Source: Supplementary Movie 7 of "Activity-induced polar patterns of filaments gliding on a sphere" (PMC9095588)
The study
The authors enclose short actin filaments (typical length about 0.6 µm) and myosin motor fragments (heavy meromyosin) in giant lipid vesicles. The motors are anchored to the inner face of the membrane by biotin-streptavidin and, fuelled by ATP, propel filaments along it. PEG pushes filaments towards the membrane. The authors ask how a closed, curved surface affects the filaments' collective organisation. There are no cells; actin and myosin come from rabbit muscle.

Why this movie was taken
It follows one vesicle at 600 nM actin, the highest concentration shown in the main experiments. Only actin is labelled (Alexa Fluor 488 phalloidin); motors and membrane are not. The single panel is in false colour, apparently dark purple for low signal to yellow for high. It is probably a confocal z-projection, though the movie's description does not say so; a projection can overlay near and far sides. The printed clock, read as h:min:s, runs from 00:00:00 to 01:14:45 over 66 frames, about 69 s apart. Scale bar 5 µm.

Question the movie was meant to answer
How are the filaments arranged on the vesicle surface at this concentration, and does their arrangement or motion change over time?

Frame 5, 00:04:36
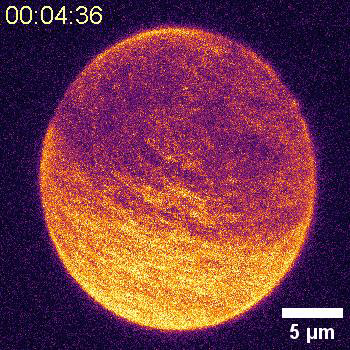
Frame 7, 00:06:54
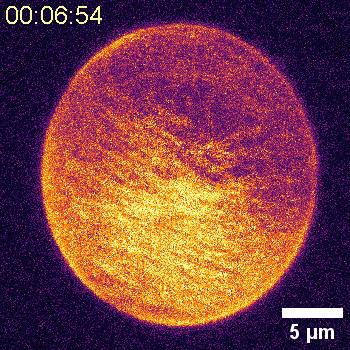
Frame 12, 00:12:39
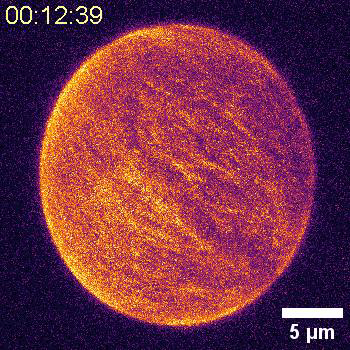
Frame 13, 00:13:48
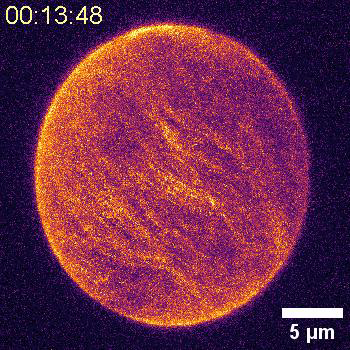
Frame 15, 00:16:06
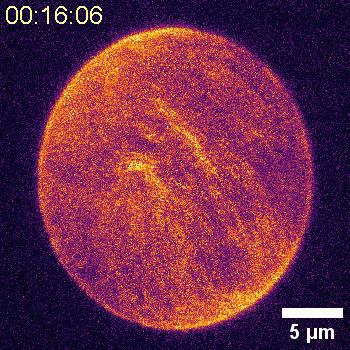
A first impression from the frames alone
Dense actin masses repeatedly come onto the face from the same end of the vesicle. Seen: in four separate episodes actin is first concentrated at the lower rim or lower shoulder, then moves onto the face and toward mid-vesicle while the lower rim thins. At 00:24-00:30 the dense part also shifts toward the upper pole. I see no equally clear episode of a dense mass descending from the upper pole. Inference: this asymmetry could mean net polar circulation with a lasting direction, although the notes called flow direction unknown. Persistent rolling of the vesicle, or circulation of the fluid membrane, would give the same bias.

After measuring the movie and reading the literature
Actin patches enter the face from one side
On one actin-lined vesicle, all four of the listed dense filament patches came onto the visible face from the same lower end, which fits the one-way circulating band the authors already describe, though only one is clearly followed all the way across and rolling of the whole vesicle was not ruled out.

What cannot be decided comes first: no membrane marker or sparse second-colour filaments were imaged, so gliding of actin and rolling of the vesicle cannot be separated here. No other opened movie shows a band, so repetition is untested.

The observation itself holds. In this one vesicle, 4 of 4 listed dense patches come onto the face from the lower end, and the midline kymograph shows no dense streak descending. The flow of smoothed density is upward in 56 of 65 frame pairs. The claim must stay narrow: only one patch, frames 15-30, is clearly followed from bottom to top; the first leaves by the left rim, with sideways or downward flow at about frames 8-13. Significance is p=0.0004 to 0.004 with 5-8 frame blocks but 0.063 with 13-frame blocks. The lower-end signal has no short-lag correlation peak with the face, although the face leads the top by 5-6 frames.

The missing downward traffic needs no special cause. Synthetic spheres show that a view dominated by the near hemisphere gives this bias, and equal overlay of both sides cancels it.

I favour a patchy polar band circulating one way, at about 65%. The authors independently describe such circulation, and a jammed vesicle moves about a third as fast. Against it, patches follow the filament axis within 30 degrees in only 10 of 27 well-fitted pairs and run more than 60 degrees off it in 9 of 27; median speed is 16.5 nm/s, below the authors' 40; and the jammed vesicle drifts just as persistently, only slower. A rigid rotation fits short intervals well. Rolling therefore stays at about 27%, although its fitted axis jumps and the outer medium was thickened to prevent drift.

The source paper, the only paper I opened, already gives the essential result: coherent polar rotation of bands at about 40 nm/s, with this movie labelled a circulating polar band. Figs 2e and 4h show band stills, some visibly uneven. Its optical flow failed on bands, so direction over time was not plotted.

What remains is the mean filament axis, which turns unevenly by about 112 degrees in 75 minutes, at odds with bands described as stable. With one vesicle and no control for spin, this is a lead only. The finding as written is real, mostly expected, and of low novelty.

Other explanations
1. Rolling of the vesicle or circulation of the membrane, alone or with gliding: about 27%. FOR: rigid rotation fits three-frame changes (median correlation 0.95, no-motion 0.82) with 51 of 63 windows up; explains motion across filaments; authors name rotations of the GUV as a confounder; even the jammed vesicle drifts one way. AGAINST: fitted axis and speed jump between windows; methylcellulose was added outside to prevent drift; authors saw no indication of lipid flow. The fit has three free parameters on smooth images, so it neither proves nor excludes rolling. 
2. Chance wobble with no lasting direction: about 6%. FOR: four episodes, p=0.063 at 13-frame blocks, and one episode leaving sideways. AGAINST: p 0.0004-0.004 with shorter blocks. 
3. Drift, focus or display artefact: about 2%. AGAINST: outline re-centred, saturation steady. 
4. One patch returning at a fixed lap time: not supported. Arrivals near 3, 17, 55 and 70 min are uneven and face autocorrelation shows no recurrence up to 20 frames, 23 min; longer laps were not tested.

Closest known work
PMC9095588 (source; the only paper opened): same vesicles; already states one-way band circulation at about 40 nm/s. Left over: the uneven patches, time-resolved direction and the turning of the band axis in this one vesicle. 
Seen as search abstracts only, not opened: PMC10039078 (rotating spherical tissues with a travelling velocity wave; cells, not filaments), PMC5121334 (active nematic shells with oscillating half-integer defects; nematic, not polar), PMC7749307 (actin motility assay with polar and nematic patterns; not on a sphere), checks. The simulations and theory of equatorial bands cited by the source (refs 23-25) were not opened, so a prior account of band reorientation is not excluded.

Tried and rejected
Fine-texture template matching: about a third of windows above threshold, 113 up against 73 down, not used. Fixed lap period: none up to 23 min. Rigid-rotation fit as a test of rolling: does not discriminate. Persistence in the jammed vesicle as a clean negative: fails, it is higher (0.76) than here (0.63), though slower. Lack of descending masses as independent evidence: rejected, a one-hemisphere view would hide them.

